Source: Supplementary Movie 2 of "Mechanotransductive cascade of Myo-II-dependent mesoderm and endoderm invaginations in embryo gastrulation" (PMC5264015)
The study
The authors film ventral (mesoderm) cells of living early Drosophila embryos by spinning-disc microscopy. In some embryos they knock down the ventrally expressed genes snail (sna) and twist (twi) by RNAi injection, and in others they also apply pulsed magnetic forces to cells loaded with magnetic liposomes, to test how mechanical strain relates to cell shape and Myosin-II.

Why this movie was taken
It is a comparison movie, an embryo injected with sna and twi RNAi at about stage 6; the caption mentions no magnetic stimulation. Green is Spider-GFP (Gilgamesh), which labels cell plasma membranes and so outlines the cells; red is Myo-II-mCherry (sqh-mCherry), the light chain of Myosin-II. It is a single merged view of the cell apices, described as un-zoomed. The stated duration is 900 s for about 100 frames, so roughly 9 s per frame if evenly spaced. The sample frames show no printed clock or scale bar. The orientation of the embryo in the frame is not stated.

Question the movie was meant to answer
How do the apical areas of the cells and the Myosin-II signal behave over time in this embryo?

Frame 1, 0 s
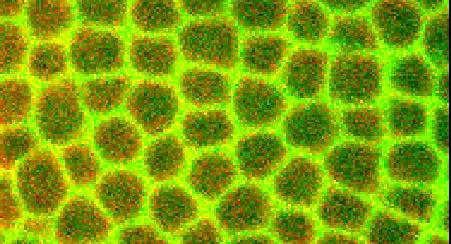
These ventral cells belong to a single-layered epithelium, newly made by cellularization, that would normally fold inward as mesoderm at about this stage. In wild-type embryos, Twist and Snail switch on a programme, including Fog signalling through G-protein-coupled receptors and Rho1, that gathers Myosin-II on the medial apical cortex. There it pulls on an actin meshwork anchored to adherens junctions. Snail is needed for the early pulsed contractions and Twist for stabilising the shrinkage between pulses, so that apices narrow by ratchet-like steps and the furrow forms. Here RNAi targets both genes and no magnetic force is mentioned, so the movie asks what apices and Myosin-II do without that programme or an imposed strain.

At the start, the tissue looks unconstricted. Spider-GFP outlines a continuous sheet of rounded to polygonal cells with open apices; small and large cells are intermixed, with no band of narrowed cells. Myosin-II is concentrated along the cell outlines, as a broad cortical signal, while the middle of most apices is its dimmest part, especially in large cells. That is the reverse of a constricting mesoderm, where bright patches sit mid-apex. This fits effective knockdown, but one frame cannot exclude an embryo that has simply not yet begun constricting. Myosin-II is stronger toward one end of the field, which could reflect embryo curvature or focal depth.

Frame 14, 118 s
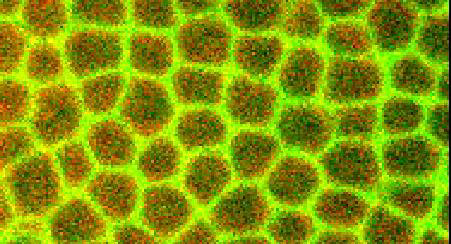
The epithelium stays at rest: over these two minutes the apices remain open, followed cells keep the same neighbours, and small and large cells persist side by side. In wild-type mesoderm, medial Myosin-II pulses recur about every 85 s before constriction starts (PMC4445457), so this interval could have captured at least one. Here no patch of Myosin-II condenses mid-apex and then draws its membrane inward. That strengthens the case that losing Snail and Twist has removed the contractile drive, although a late-starting embryo is still possible.

The cells are not rigid. Several outlines become slightly more angular or flattened without progressive loss of apical area, probably from small tension imbalances between neighbours. The sheet also shifts slightly as a unit, which could be tissue flow or embryo movement.

The Myosin-II outlines begin to fade: their contrast against the cell centres drops by about a sixth, while Spider-GFP contrast does not drop. The apices therefore look relatively richer in Myosin-II without clear evidence of recruitment. mCherry bleaching under a rescaled display is a likely cause, though real loss from the cell edges could add to it.

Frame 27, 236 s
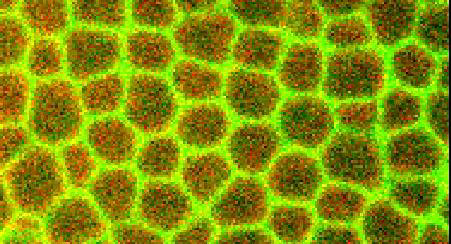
The epithelium still does not constrict, but its cells trade small amounts of apical area. A small cell wedged between two much larger ones loses about a tenth of its open apex, flattening as it does so, while the large apices above and below it gain roughly 15% and become taller; all three keep their contacts with one another. The change is local and uneven, unlike mesoderm furrowing, where many adjacent apices shrink together.

As that small cell flattens, its medial Myosin-II goes from about 14% to about 27% above that of its large neighbours, but as shifting specks rather than a lasting medial patch. It may be weakly contractile, or simply squeezed as its neighbours relax, its unchanged Myosin-II crowded into less area; a slight tilt or change in focal depth could also alter the outlines. The frames cannot separate these.

After nearly four minutes, spanning about two or more pulse periods expected of wild-type mesoderm, no cell shows stepwise narrowing. This makes loss of the Snail/Twist programme the likelier explanation, although late staging is not fully excluded. The Myosin-II outlines have lost about a third of their starting contrast, so faint pulses are already harder to exclude.

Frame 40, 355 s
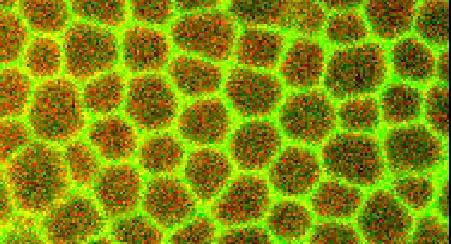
The small cell that looked squeezed between two large neighbours has now regained height and most of its lost area, and the large cell beneath it has become slightly shorter. Its earlier flattening was therefore reversible, which argues against the start of ratcheted constriction. Its Myosin-II falls back to the earlier level relative to the large cells, so signal and area moved in opposite directions through squeeze and recovery. An unratcheted contraction would do this, but so would a fixed amount of Myosin-II being crowded and then spread out.

Nearby, another small cell loses about a quarter of its open apex, mostly in the first 90 s of this interval, and then stays small. As it draws back from one large neighbour, the cell below pushes a corner into the gap and gains a contact with that neighbour. This is a local neighbour change around one shrinking apex, not tissue-wide intercalation. No condensed Myosin-II patch accompanies the loss, so it could be passive compression or a tilt out of focus as easily as weak contraction. At the margin of the field a further small cell is losing the visible border with a large neighbour.

Elsewhere, apices stay open. Nearly six minutes without coordinated constriction further favours loss of the Snail/Twist programme over late staging, without proving it.

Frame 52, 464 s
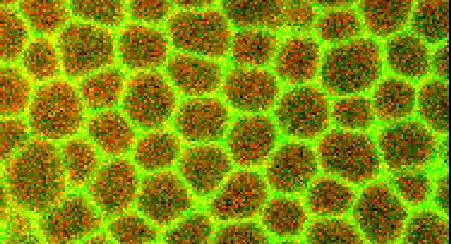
The epithelium still holds most apices open, but a few cells now lose area slowly rather than only changing shape. The shrinking small cell among larger neighbours becomes roughly triangular and gives up about another tenth of its apex. It has almost lost contact with one large neighbour, where the cell below now shares a longer border. Toward the middle of the sheet, two adjacent cells, one of middling size and one larger, each lose around 15% of their open apex. The small cell between two large ones flattens and then fluctuates. The sheet's cell centres have drawn together only slightly, by about 2% in area. Uneven tension or crowding probably drives this; slight tilt or focal change could also reshape such profiles.

No medial Myosin-II patch builds up. Across followed cells, though, Myosin-II in the middle of the apex has so far tended to rise when that apex narrows and fall when it widens (mean correlation about -0.4; almost none for Spider-GFP). Neither leads clearly. This could be weak, unratcheted contractility, such as persists in Twist-depleted embryos (PMC4445457), or the edge-rich signal being crowded toward the centre.

The study's wild-type movie also starts with open apices, but shows Myosin-II patches by about six minutes and a deepening furrow by about eight. Their absence here further supports loss of the Snail/Twist-dependent contractile programme and makes a merely late start less likely.

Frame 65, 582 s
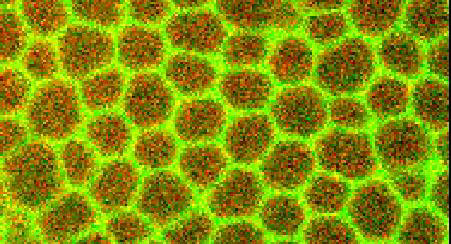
The epithelium still shows no furrow-like constriction, but it is compacting a little: the followed cell centres now enclose about 5% less area than at the start, more along one axis than the other. Part of that could be a changing section through a curved embryo. The small cell lying between two large ones becomes boxy, then more compact, and ends flatter, while the large apices stay broad. Around 545 s its Myosin-II specks look denser toward one side, but they have dispersed again by the time it is flattest. This could be a weak, unstabilised contraction, but the fluctuation is close to the signal's grain, and passive squeezing or a focal change fits as well.

Two adjacent cells in the middle of the sheet keep shrinking, each by a further tenth or so, without a visible rebound. A teardrop-shaped cell becomes rounder and about 15% smaller, and its elongated neighbour also rounds up, as if tension where they meet has been redistributed. The roughly triangular small cell grows hazier, so its apex may be leaving the focal plane; its former contact with one large neighbour is gone.

Most followed cells keep their neighbours, and Myosin-II forms no lasting medial patch, although its outline contrast is now less than half the starting value. Local, gradual shape change over nearly ten minutes is what one would expect if the cortex can still deform but lacks the Snail/Twist-dependent drive to ratchet inward together.

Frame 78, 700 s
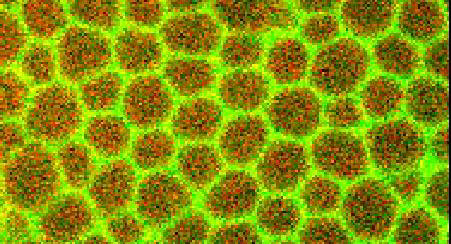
The sheet goes on compacting gently, its cell centres now enclosing about 7% less area than at the start, while individual apices change slowly and no furrow forms. The small cell between two large neighbours becomes narrower and a little taller, so its shape changes more than its area, which drifts down by only a few per cent with no clear rebound. That gives no sign of a two-minute contraction and relaxation cycle. In Twist-depleted embryos pulses still recur about every 95 s at first and are mostly unratcheted (PMC4445457); a brief one of small amplitude could be hidden here by noise.

Other small cells lose more. The hazy triangular cell shrinks by about a fifth, and another small cell beside it by about a seventh. In the middle of the sheet, a meeting point of four cells resolves, as the smaller of two shrinking cells gains a short contact with a cell that had lain diagonally opposite. This is a small neighbour change, without a visible Myosin-II cable.

The large apices stay broad, with only modest rounding. Myosin-II forms no medial patch, but with only a little over a third of its starting outline contrast left it can no longer exclude weak ones. Nearly twelve minutes without coordinated constriction further supports a missing Snail/Twist-dependent drive over late staging.

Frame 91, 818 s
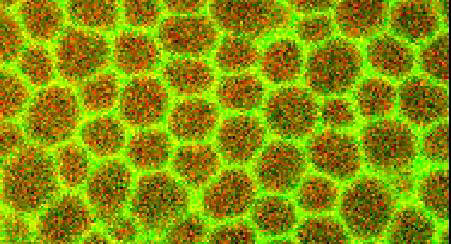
The epithelium still forms no furrow, but the small cell between two large neighbours now loses about a tenth of its open apex. It rounds up by about 718 s, then narrows gradually until it is clearly smaller at 818 s, without a clear rebound. Its Myosin-II specks look denser at moments, around 800 s for example, but form no lasting medial patch. Weak contraction is possible, but so are crowding by its neighbours or an apex slipping below focus. This slow loss shows that its area changes are not always reversed, without showing ratcheting.

The hazy small cell loses most of its outline by 818 s, and the two larger cells flanking it begin to meet over the space it leaves. Another small cell at the opposite end of the field also shrinks, by about a quarter, and blurs. Both could sit or tilt deeper than their neighbours or be closing their apices under pressure from them; division is not evident, and a single plane cannot test for extrusion.

Most large apices remain broad, and the followed patch as a whole has compacted by about 9% in area. After more than thirteen minutes, shrinkage that is strongest in scattered cells still fits a tissue lacking the coordinated Snail/Twist-dependent drive.

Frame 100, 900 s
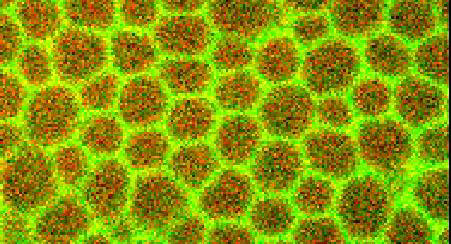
The epithelium reaches the end of the movie, fifteen minutes in all, without folding. The small cell between two large neighbours stops losing area: it stays roughly as compact as at 818 s, slightly boxier near 855 s, with no second step inward and no full rebound. A ratchet would be expected to add further steps, so its earlier loss looks more like a new balance with its neighbours, or a deeper apex, than the start of constriction. Its Myosin-II remains speckled, with no lasting medial patch.

The hazy small cell does not return: its faint interior keeps filling with membrane signal and is almost lost by 900 s, while the cells on either side extend their shared contact across the site. The small cell at the opposite end of the field shrinks further and is nearly lost as well. Apices sinking below the section, or closing and being covered by neighbours, would both look like this. Elsewhere a few cells flatten slightly while large apices stay broad, and the patch compacts no further.

Overall, these apices deform mainly one by one, with only mild compaction of the sheet. This fits loss of Snail/Twist-dependent medial Myosin-II activation, although the movie alone cannot confirm knockdown or exact stage. The Myosin-II outlines have lost about 70% of their starting contrast, so its late absence of patches is weaker evidence than the shape record.

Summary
Wild-type ventral cells need Snail and Twist to gather Myosin-II on the medial apical cortex, where pulses and then stabilisation ratchet apices inward. Both genes were targeted here, and no furrow formed. At 0 s large and small apices were intermixed and open, with Myosin-II along the cell outlines and the apex centres dim. Through about 355 s the cells mainly traded small amounts of area: a small cell squeezed between two large ones by 236 s recovered by 355 s. From about 400 s the sheet compacted gently, by about 9% in area at 818 s, part of which may be a changing section through the curved embryo. Loss was uneven. The small cell shrank slowly, by about a quarter between 355 and 818 s, then held its size to 900 s. Several cells lost a fifth or more, a few small ones lost their outlines, and most large apices stayed broad. Most neighbours were kept, but contacts changed around the vanishing cells and at one four-cell meeting point. The apical surface could therefore deform, probably under uneven local tension, but generated no coordinated inward pull.

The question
The movie answers partly. Apical areas fluctuate cell by cell, some cells shrink slowly, and most apices remain open: compare 0, 464 and 900 s. Myosin-II starts at cell outlines and never forms a lasting medial patch, whereas the study's wild-type movie shows patches by about six minutes and a deepening furrow by about eight. The absence of furrowing over 15 minutes is clear. The absence of weak single-cell pulses is not, because Myosin-II outline contrast falls by about 70%, probably largely by bleaching; the study's snail-only RNAi movie fades similarly. Without a knockdown readout, the movie cannot by itself attribute the result to loss of Snail and Twist.

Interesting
First, several small cells lose their outlines. One fades by 900 s as its neighbours meet over it. Another, beside a large cell at the field edge, is distinct at 0 s, has lost most of the border between them by 464 s and is not separable by about 600 s. Their apices may sink or be crowded out by larger neighbours. The loss is fairly certain, its cause is not; z-stacks with a junction marker would distinguish sinking, extrusion and fusion.

Second, over about the first 400 s medial Myosin-II rose slightly as an apex narrowed and fell as it widened (mean correlation about -0.4), with almost no such link for Spider-GFP. The link is moderately certain, its meaning is not: residual unratcheted contractility, or an edge-rich signal crowded into a smaller apex. Repeating it with ROCK inhibition and a higher-resolution Myosin-II probe would test this.

Third, apices look relatively richer in Myosin-II later because the outlines fade and the display is probably rescaled, so recruitment is not shown. Real loss from the cell edges could contribute. Unscaled, bleach-corrected channel intensities would decide.

